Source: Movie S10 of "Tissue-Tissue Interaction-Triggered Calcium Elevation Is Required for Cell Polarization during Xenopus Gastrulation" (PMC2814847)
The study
The authors image intracellular calcium in Xenopus laevis gastrula tissues and explants, and ask how contact between tissues and mechanical stimuli relate to calcium and to cell polarity in the chordamesoderm.

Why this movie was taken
It looks at calcium at single-cell resolution in dorsal tissue taken directly from the embryo, during the period of convergent extension. The sample is a dorsal marginal zone (Keller) explant cut at stage 10.5 and cultured on fibronectin-coated glass at 13°C; no inhibitor or morpholino is described for this movie. mRNAs for G-CaMP (green, brighter when calcium rises) and membrane-RFP (red, cell outlines) were injected dorsally at the four-cell stage. G-CaMP level may differ between cells, so steady brightness need not mean calcium. Single confocal view, images every 40 s; the matching figure puts the start at about stage 11.5-12. No clock, scale bar or labels are printed; the tissue regions and explant orientation are not marked in the frames.

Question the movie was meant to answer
Do calcium changes occur in cells of the dorsal marginal zone during this period, and if so where, when and in how many cells?

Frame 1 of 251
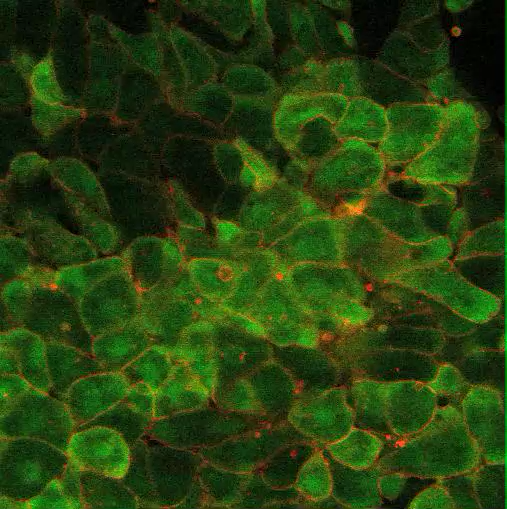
The dorsal marginal zone of the Xenopus gastrula is the tissue that builds the body axis: its chordamesoderm becomes notochord, next to prospective neural ectoderm. In convergent extension, as known from other work, these cells polarise mediolaterally, pull on neighbours with lamellipodia and intercalate, narrowing and lengthening the tissue. Cytosolic calcium, released from the ER or entering through membrane channels, can act on actomyosin, adhesion and signalling within seconds to minutes. G-CaMP should therefore report a rise as a cell brightening above its own baseline and then fading, while membrane-RFP shows whose cell it is and how its shape changes. At 40 s per image, very brief spikes could be missed.

At the start, the explant is a cohesive sheet with a few gaps between cells. Most cells are rounded or polygonal; some are elongated or tapered, but they share no clear axis across the field, so mediolateral alignment is probably still incomplete. G-CaMP is uneven from cell to cell, with bright cells directly abutting dim ones. Unequal mRNA inheritance after four-cell injection could explain this mosaic, as could cell thickness or focal depth, so I cannot call any bright cell calcium-active yet. This frame gives each cell's baseline; only change over time will reveal transients.

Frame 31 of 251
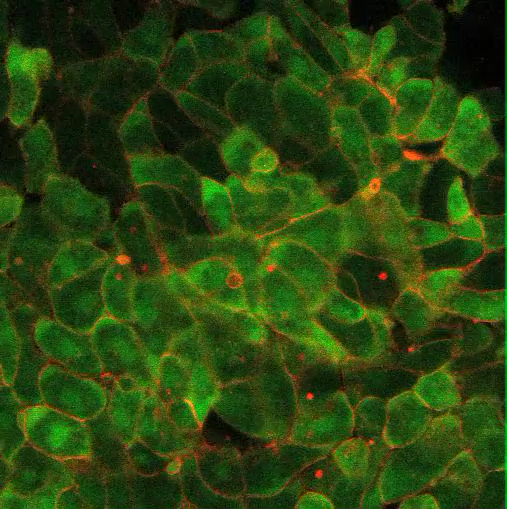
Over these 20 minutes the explant cells exchange neighbours and change shape, and at least one already fires a brief calcium transient. A broad cell left of centre, beside the bright cell holding a membrane-RFP ring, brightens by roughly a third at frame 25 and is back at its baseline in the next image, so the rise and fall fit within 80 s. Its outline and neighbours barely change, so movement into the plane is unlikely. A dim cell near the upper-left margin brightens in the same one-image way at frame 23, but it sits deep and moves, so it is a weaker candidate.

In the bright upper cluster, the cell that cupped a dim neighbour loses that profile within about 3 minutes, and narrower, dimmer cells gradually appear among the bright ones. Protrusion and cortical actomyosin probably drive this, although cells entering or leaving the single optical plane could look similar. Elongation still has no shared axis across the field, so I cannot call it mediolateral intercalation.

A membrane-RFP-rich spot persists where several cells meet, perhaps folded membrane or a junction under tension. Lower in the sheet a gap opens and remains, so local adhesion or tension has changed. Several bright cells stay bright as they move and reshape, which favours unequal G-CaMP expression.

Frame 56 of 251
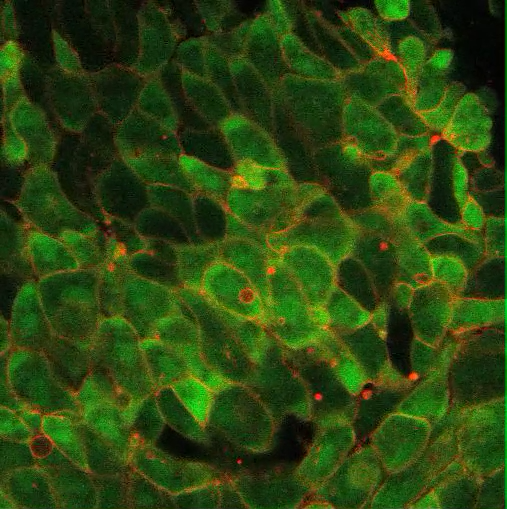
One margin cell now gives a clear calcium transient. This wedge-shaped cell, squeezed between two others at the explant edge, is at baseline at frame 42, about two-thirds brighter at frame 43 and back at baseline at frame 44, so the whole event fits within 80 s. The rise is strongest at its inner end, facing the tissue. Unequal G-CaMP expression cannot explain a rise and fall within one cell. The small cell lining the dark space below brightens gradually from before frame 40 and fades slowly, so it is probably a high-expressing cell moving through the plane.

The transient coincides with closure of the small gap beside the wedge-shaped cell: the gap is still open just before the flash and is flattened under a membrane-RFP-rich streak just after, when the neighbours have also shifted together. Calcium may promote actomyosin contraction there, or the same stretch may trigger the calcium; one image per 40 s leaves the order unresolved.

Elsewhere, the sheet loosens. The lower gap widens into a crescent and a second slit opens. The wedge cell beside the crescent brightens and stays bright, so sustained calcium, compaction and focus remain possible. The ring-like membrane spot disperses and its straight border is lost, consistent with tension release or movement out of plane.

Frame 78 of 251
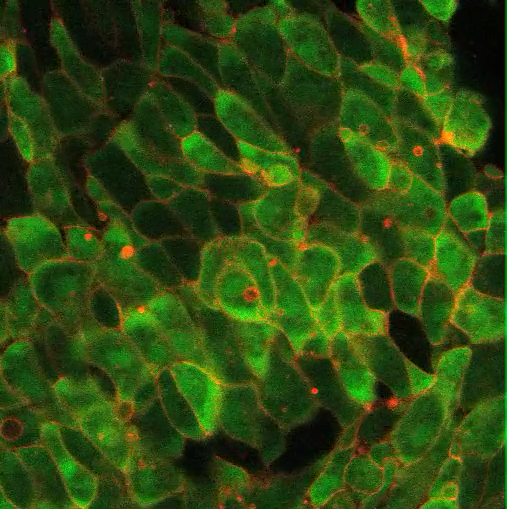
A small group of touching cells now fires a calcium transient together, the first multicellular event. At frame 58 about four to six adjoining cells right of centre, beside the right-hand slit, brighten by roughly a quarter to a third and are back near baseline in the next image, while the rest of the sheet does not change. The rise is modest and fits within 80 s. Because outlines and neighbours stay the same, focus and repacking cannot explain it; a signal passed between cells, secreted ATP or shared stretch near the opening slit could.

For the rest of these 15 minutes the tissue mainly repacks. A cell that began as a small round profile at the tip of the slit widens steadily into a full polygon, wedged between a dim cell and its other neighbour. Near the margin, a small bright cell likewise lengthens, and the dark space beside the earlier transient shrinks as adjoining cells enlarge. These cells are probably squeezing between neighbours or rising from a deeper layer.

The wedge cell beside the crescent broadens to a half-moon yet stays bright, so compaction alone is unlikely. In the upper half, several cells now lengthen along a similar oblique axis, which had been limited to the upper left. This is consistent with early polarised intercalation, but the unmarked orientation prevents calling it mediolateral.

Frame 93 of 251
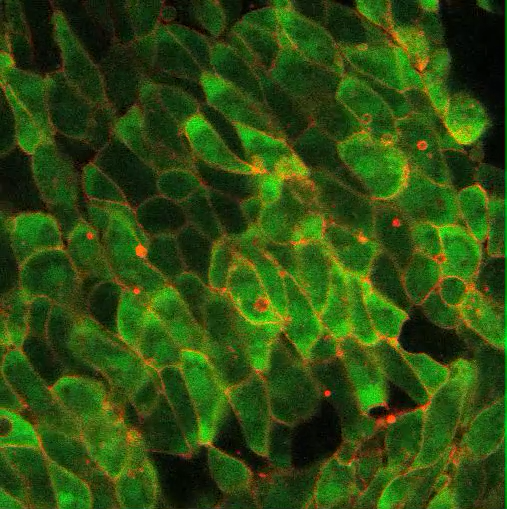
Two single cells fire brief calcium transients or candidates in these 10 minutes. In the centre, a small round cell outlined by a membrane-RFP ring nearly doubles its G-CaMP signal at frame 89 and is back at baseline in the next image, with its outline still in place; the event fits within 80 s and its neighbours do not flash. At the lower-left edge of the view, a cell stays dim and then brightens more than twofold across its cytoplasm at frame 93, within 40 s, again while adjoining cells stay unchanged.

Slow G-CaMP accumulation cannot explain that speed, and the round membrane-RFP structure inside the lower-left cell remains in view, arguing against a wholesale focus change. Release from the ER or entry through channels could; the fall of this second cell is not yet seen.

Elsewhere, brightening tracks shape. The cell at the corner of the right-hand gap expands steadily from a small corner into a full polygon and stays bright, so cell movement into the plane may suffice. The half-moon cell narrows into a wedge whose tip meets a cell across the crescent, perhaps restoring contact. The nested central profiles give way to slimmer cells, and the oblique alignment strengthens, consistent with continuing intercalation.

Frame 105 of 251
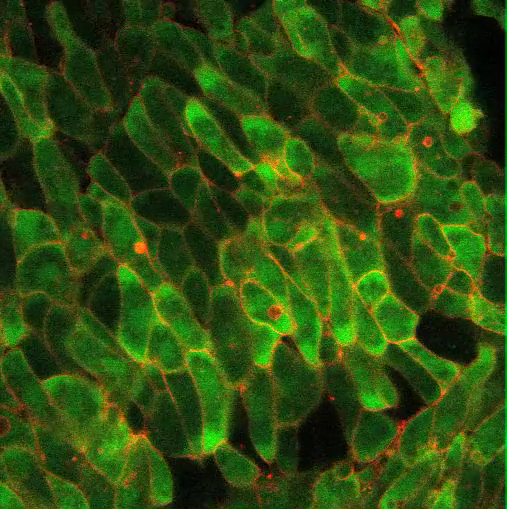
The candidate at the lower-left edge now qualifies as a calcium transient: the cell is back at its dim baseline in the image after its frame 93 peak and stays there. Its round membrane-RFP structure is still in view, and its neighbours show no matching flash. Rise and fall together therefore fit within 80 s, as expected of brief release or entry followed by rapid pumping of calcium out of the cytosol, in one cell without visible spread.

At the upper-right margin, a rounded cell brightens from about frame 99 as it shrinks to a compact profile. Calcium-driven contraction is possible, but compaction or focus could also brighten it.

Elsewhere, cells repack. A small bright profile wedged above the gap-corner cell grows steadily into a full round cell, probably rising from deeper. The wedge cell lining the larger gap becomes slender, and beside the lower gap a bright-ended cell pushes a blunt lobe into the space. More central cells now share the oblique long axis, strengthening the case for polarised intercalation.

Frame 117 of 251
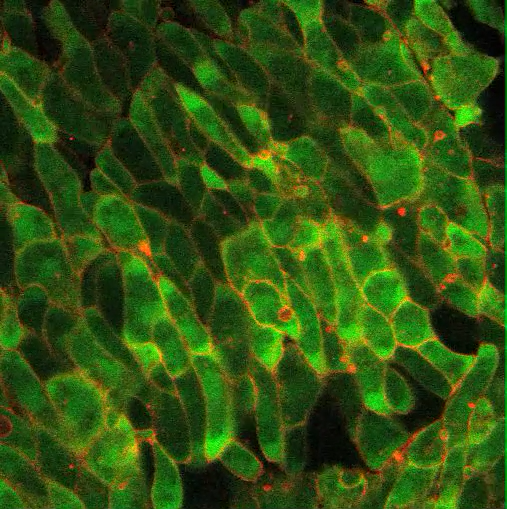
No cell completes a G-CaMP rise and fall over these 8 minutes, so calcium activity stays sparse while cells keep repacking. In the upper centre, a small wedge between dim cells becomes bright by about frame 113 and remains so. A high-expressing cell entering the plane would explain this as well as calcium would.

The compact cell at the upper-right margin also stays bright, favouring compaction or high expression over a brief transient. Its neighbour spreads into a broad, pointed profile facing the free space, perhaps crawling outward where contacts are missing.

The round cell above the gap-corner cell keeps enlarging and the gap beside them narrows, as expected if cells insert from a deeper layer, though tilt remains possible. Beside the lower gap, membrane-RFP now outlines a complete, dimmer oval next to the bright-ended cell, so the "blunt lobe" I described is probably a separate neighbour. Many cells keep the shared oblique long axis, consistent with continuing intercalation.

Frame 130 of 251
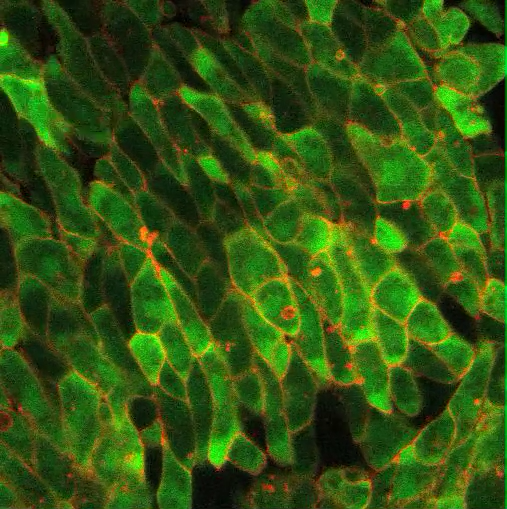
The elongated cell at the upper-left edge of the view gives a new calcium candidate: it stays near its earlier level for most of these 9 minutes, then brightens by about half along its length within 40 s, at frame 130. It also looks broader, with a frayed inner end, so contraction or a shift in focus could contribute. A small spot above it nearly doubles in the same image and adjoining profiles brighten faintly, so the activity may be shared, but one image cannot show spread. Only a subsequent fall would establish a transient.

In the left-centre group, a small wedge cell grows into a full polygon and looks brightest around frame 128, then slightly dimmer, a weaker candidate. By contrast, the small bright profile below the large round-ended cell enlarges steadily, as expected of a high-expressing cell rising between dim neighbours.

The compact upper-right margin cell now spreads with a ragged edge yet stays bright, so compaction, which I favoured, is unlikely; high expression or sustained calcium fits better. The right-hand gap narrows to a slit as neighbouring cells close in, and the shared oblique alignment persists.

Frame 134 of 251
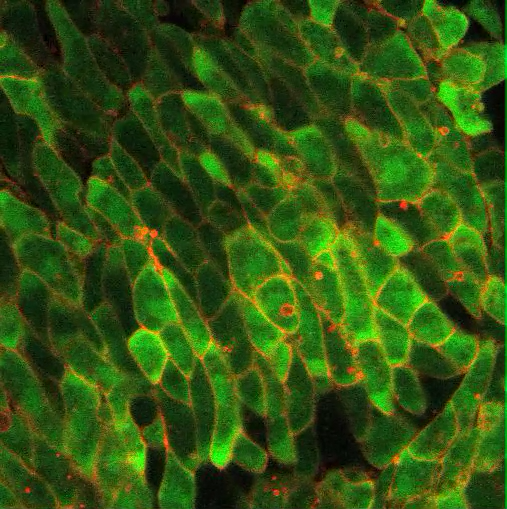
The elongated cell at the upper-left edge has completed a calcium transient: its G-CaMP signal is back near its earlier level within 40 s of frame 130 and stays there. Since the rise also took at most 40 s, the whole event fits within 80 s, probably brief calcium release or entry followed by pumping back into the ER or out of the cell. Its outline stays broadly the same as the signal falls, so compaction or departure from the plane is unlikely. The frayed inner end I noted also disappears within 40 s, so it is weak evidence for contraction.

The small spot above fades over the same interval. Its activity may be linked, but one image per 40 s cannot show which came first, and most neighbours show no comparable flash.

The left-centre wedge cell remains bright and full, weakening its calcium candidacy and favouring high expression or movement into plane. The shared oblique alignment persists, with no obvious repacking tied to the transient.

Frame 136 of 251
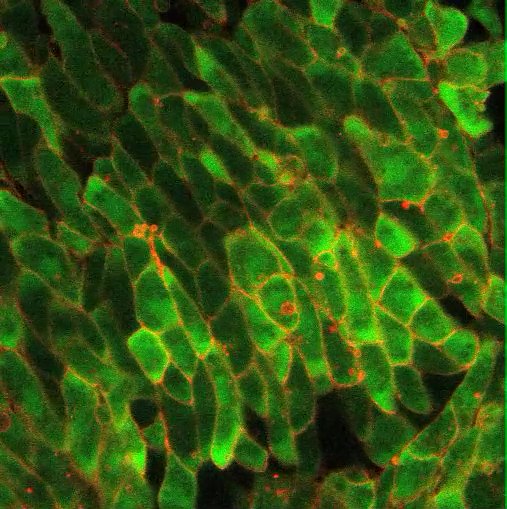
A connected patch of roughly ten to fifteen cells in the upper left now fires a calcium transient together, the first large multicellular event. G-CaMP is near baseline at frame 134, very bright at frame 135 and back near baseline at frame 136, so the visible event lasts under 80 s. The patch includes the elongated cell that fired at frame 130. Outlines and the membrane-RFP cluster persist, ruling out a focus shift or repacking.

The response is graded: a core of intensely bright cells borders weaker ones, and faint signal appears within part of the dark space between them, so low-expressing cells may bridge it. Cells across the cleft on the far left and the rest of the sheet stay unchanged. This fits a signal passed between touching cells, perhaps IP3 or calcium through gap junctions, or secreted ATP; a shared mechanical stretch could also trigger it. Unequal G-CaMP expression may contribute to the grading, and one image cannot show origin or direction. No lasting contraction follows. The small cluster flash at frame 58 was therefore not exceptional: groups of very different size can fire together.

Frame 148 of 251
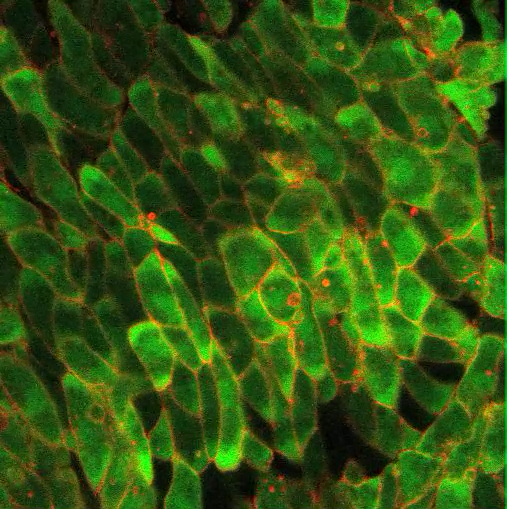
The upper-left patch stays near its G-CaMP baseline for these 8 minutes and no other cell gives a convincing transient, so the multicellular event has not started an obvious sustained oscillation, though a flash as brief as that one could go unseen. The cells that fired keep their elongated shapes and neighbours, so the calcium rise has no visible lasting mechanical effect there.

Repacking continues independently. Beside the membrane-RFP cluster, a thin sliver widens steadily into a bright spindle while the cluster reduces to fewer spots; a high-expressing cell is probably wedging into the junction, as gradual growth fits poorly with a calcium flash. The bright tip of the large round-ended cell broadens and now looks like a separate cell, so I had probably merged two overlapping cells.

Near the lower-right gap, a formerly free-ended cell extends across to the long cell opposite, splitting the space in two and probably restoring contact. A compact oval cell above also lengthens, consistent with continuing intercalation.

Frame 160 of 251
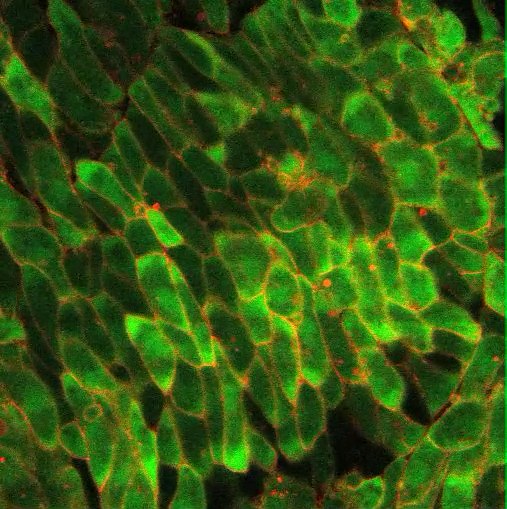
The explant keeps repacking over these 8 minutes, with no clear G-CaMP rise and fall in any cell; the upper-left patch that fired together stays near baseline. Such flashes therefore remain rare, although one as brief as the last could be missed.

Beside the membrane-RFP cluster, the bright spindle thickens steadily into a full block that now separates its dim neighbours. Its persistent signal and gradual growth support a high-expressing cell inserting into the junction, probably from deeper. Near the upper-right margin, a bright-capped cell likewise swells into a rounded profile, while the ragged margin cell draws out into a narrow strip along the edge, perhaps as it re-adheres to the sheet.

The central membrane-RFP tangle gains a small G-CaMP-positive core, more likely a cell tip entering the plane amid folded membrane than a calcium event, since it builds over minutes. By the right-hand gap, a cell tapers outward and the space narrows, probably restoring contact. The oblique alignment persists, consistent with continuing intercalation.

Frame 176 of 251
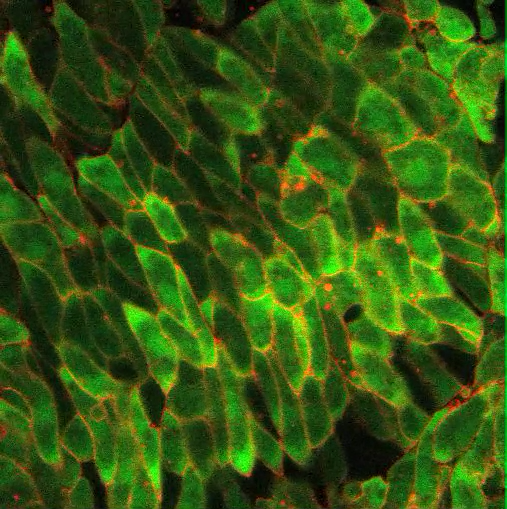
A second large multicellular calcium transient fires in the lower-left corner of the sheet, the area of the frame 93 event. Several neighbouring cells are near baseline at frame 167, intensely bright at frame 168, mostly dark again at frame 169 and all near baseline by frame 170, so the visible event lasts under 2 minutes. A few of the brightest cells keep residual signal for one extra image, which fits slower clearance, a later start or more reporter.

Outlines persist, arguing against focus or repacking as the cause, but the cells do move: for about the next two images their profiles look slightly larger and shift about twice as far as the rest of the sheet, then settle back. Brief contraction nearby or a small tilt through the plane could do this; no lasting contraction follows.

The response is again graded: a small round cell between the brightest ones stays much dimmer, and cells on both sides of a narrow cleft respond. Direct gap-junction passage across that cleft seems unlikely, so secreted ATP, shared stretch or contacts out of plane may coordinate them. The patch runs off the view, hiding its full size and origin.

Elsewhere, the G-CaMP-positive core at the central membrane-RFP tangle grows into a wedge, supporting cell entry. A small hole opens among the bright right-centre cells and persists, consistent with continuing rearrangement.

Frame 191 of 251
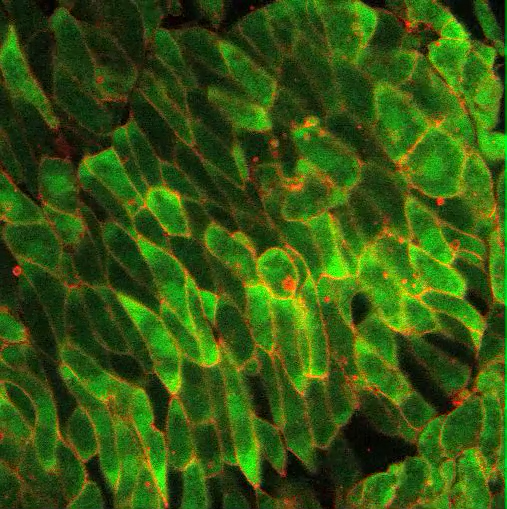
Brief calcium transients continue in single cells at the edges of the view. At the lower-right edge, G-CaMP is near baseline at frame 179, slightly raised at frame 180, bright at frame 181 and back at baseline at frame 182, so the visible event lasts under 2 minutes; the cell is cut off, so any wider spread is hidden. A rounded profile beside it enlarges over the same images and stays bright, which fits entry into the plane. At the left edge, a dim elongated cell doubles its signal at frame 188 for one image only, with its outline unchanged. Farther in on the left, another cell brightens centrally by frame 179 and then partly fades, but it also shortens and rounds, making it a weaker candidate. No large group fires.

Otherwise the sheet repacks. Two large upper-right cells slide into broader contact, and their membrane-RFP-rich border becomes longer and straighter, consistent with junction growth under tension. In the centre, a cell rounds as a membrane-RFP-rich body appears at its lower edge by frame 186 and persists; this may be internalised or folded membrane, or debris from a neighbour. The small right-centre hole lengthens, while the lower-left gap partly fills. The oblique alignment persists, consistent with continuing intercalation.

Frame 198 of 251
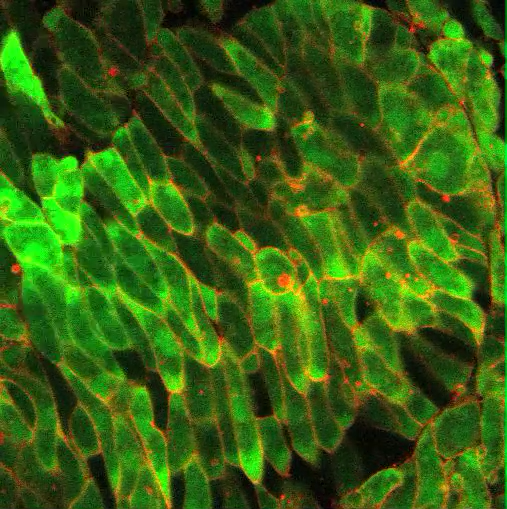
A third large multicellular calcium event is under way along the left side of the sheet. About fifteen or more adjoining cells are near baseline at frame 197, and G-CaMP has risen in all of them by frame 198, with outlines unchanged, so neither focus nor repacking explains it. An intense core grades into weaker, elongated cells that had been among the dimmest, so low reporter expression probably accounts for part of the gradient. The gradient also fits calcium or IP3 spreading outward through junctions, but one image gives no direction. The elongated upper-left edge cell, across the cleft, brightens too without visible bridging cells, which favours ATP, shared stretch or contacts out of plane. Its fall is not yet seen.

About 3 minutes earlier, a cell in the upper-left corner, next to that elongated cell, fires alone: it triples its signal at frame 193 and is back at baseline in the next image. The first large flash also followed an isolated transient in this corner by about 3 minutes, which may be coincidence.

Within the core, one rounded cell is replaced by two smaller adjoining profiles between frames 193 and 195, probably by division. The central brightening and rounding I noted earlier on the left was therefore probably mitotic, not a calcium transient. Both presumed daughters then join the flash.

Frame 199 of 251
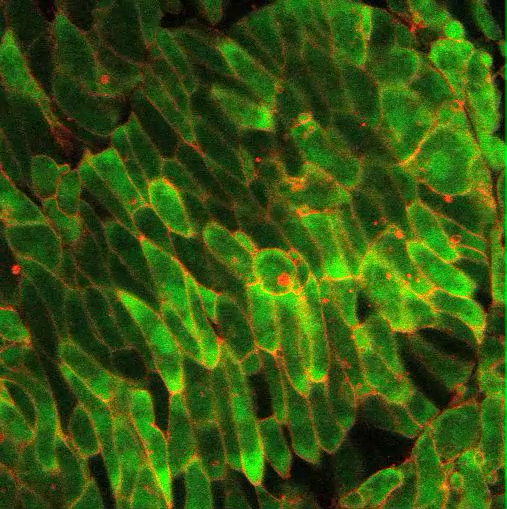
The third large multicellular calcium transient ends almost as abruptly as it began. G-CaMP falls to near baseline in the intense core, the weaker elongated cells and the edge cell across the cleft within 40 s, so the visible event lasts under 80 s, like the upper-left flash. Such speed implies that release or entry stops and pumps clear calcium in all these cells at nearly the same time. No new ring of bright cells appears beyond the patch, so a slow outward wave is unlikely; any spread was finished within one sampling interval.

Local shape changes accompany the fall. A rounded lobe on one core cell is reduced to a thin membrane-RFP loop, and near the cleft a broad cell and its membrane-RFP spot shift. Brief actomyosin contraction could do this, but movement through the focal plane remains possible, and the cells of the patch as a whole move no more than the rest of the sheet. The presumed daughters stay separate, supporting division.

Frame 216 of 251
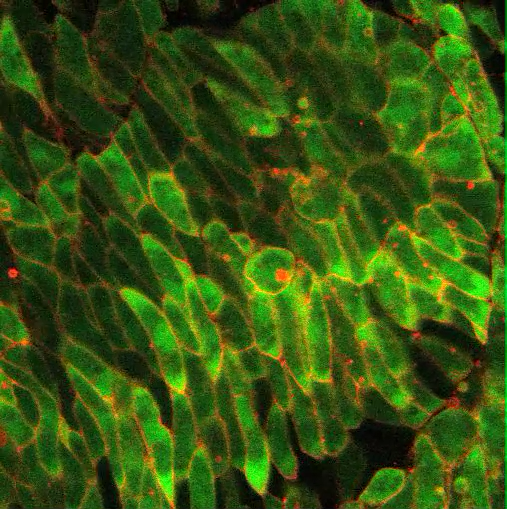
A fourth large calcium transient spreads inward from the left and lower-left of the sheet, and this time two images catch it. G-CaMP is near baseline at frame 204; at frame 205 a band of cells along the left edge is intensely bright; by frame 206 the bright area has nearly doubled, its front has advanced roughly one to four cell widths toward the interior, and one cell across the upper-left cleft has joined, while the first responders are still bright. All are back near baseline at frame 207, so the visible event lasts under 2 minutes. A front that recruits neighbours outward fits an intercellular wave carried by IP3 or calcium through junctions, or by ATP; staggered responses to one stretch are less simple. The band meets the edge of the view, so its origin is hidden.

The patch includes the lower-left area that fired at frame 168 and cells from the third flash, about 5 minutes earlier, so their stores or channels recover within minutes. The small cell enclosed by the brightest ones again stays dim. Part of what I called a narrow cleft brightens moderately, so it probably contains a low-expressing cell, and gap-junction passage there is less unlikely than I argued.

At frame 210 one small cell at the upper margin fires alone for a single image. Elsewhere, the small right-centre hole closes, the large upper-right rounded cell becomes angular as it packs against neighbours, and the oblique alignment persists.

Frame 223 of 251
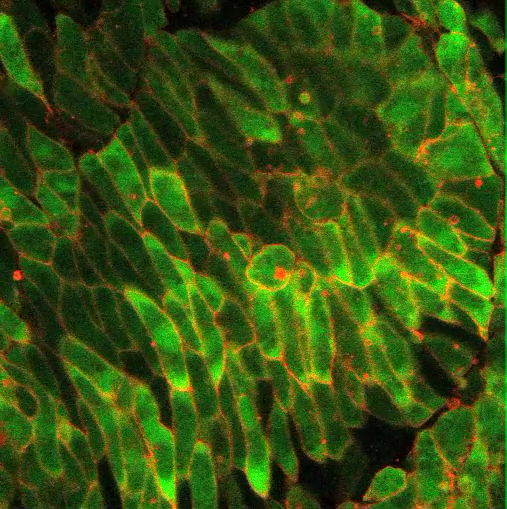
The explant is quiet in calcium terms for these 5 minutes: no cell or group shows a convincing G-CaMP rise and fall, though a very brief flash could be missed. The left and lower-left cells have now stayed near baseline for over 10 minutes since the fourth flash. The 5-minute spacing between the third and fourth events has therefore not continued as a regular rhythm, and episodic triggering fits better than a sustained oscillator.

Near the right-hand gap, several elongated cells keep brighter ends where they meet along a zigzag border. Because this pattern persists, it probably reflects local thickness or reporter-rich cytoplasm rather than transient calcium.

Repacking continues slowly. The central membrane-RFP tangle thins toward a straighter border, perhaps as folded membrane is drawn out under tension. Beside a large upper-right cell, a slim, dimmer profile becomes distinct, probably a neighbour entering the plane. The shared oblique alignment persists without an accompanying flash.

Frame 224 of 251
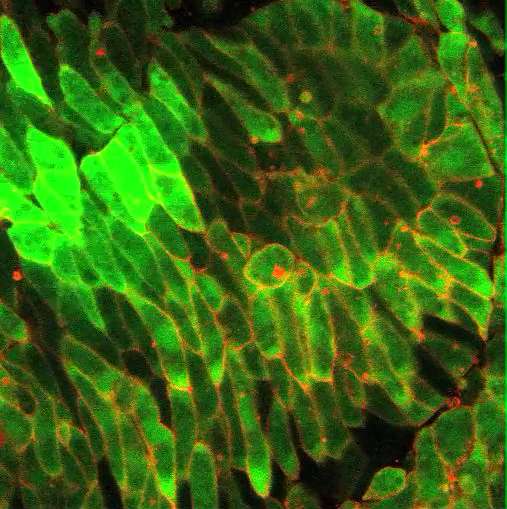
A fifth large multicellular calcium rise now sweeps the left and upper-left sheet, in twenty or more cells that were near baseline 40 s earlier. The tissue overlaps that of the third flash, about 17 minutes before, and part of the fourth, so it can respond repeatedly, while most of the lower-left territory of the fourth flash stays quiet. The elongated upper-left edge cell fires again, although it had sat out the fourth flash.

The cell with the brightest resting G-CaMP on this side is now outshone by neighbours that began dimmer, so unequal expression alone cannot explain the intense core. Calcium probably rises most there and less in the surrounding elongated cells, consistent with junctional spread, secreted ATP or graded stretch; one image gives no direction.

Cells on both sides of the cleft respond, and faint G-CaMP now reveals low-expressing cells within much of that dark space, further weakening my case against contact-based transmission. Most outlines persist, though cells near the cleft shift slightly, so contraction remains possible. The fall is not yet seen.

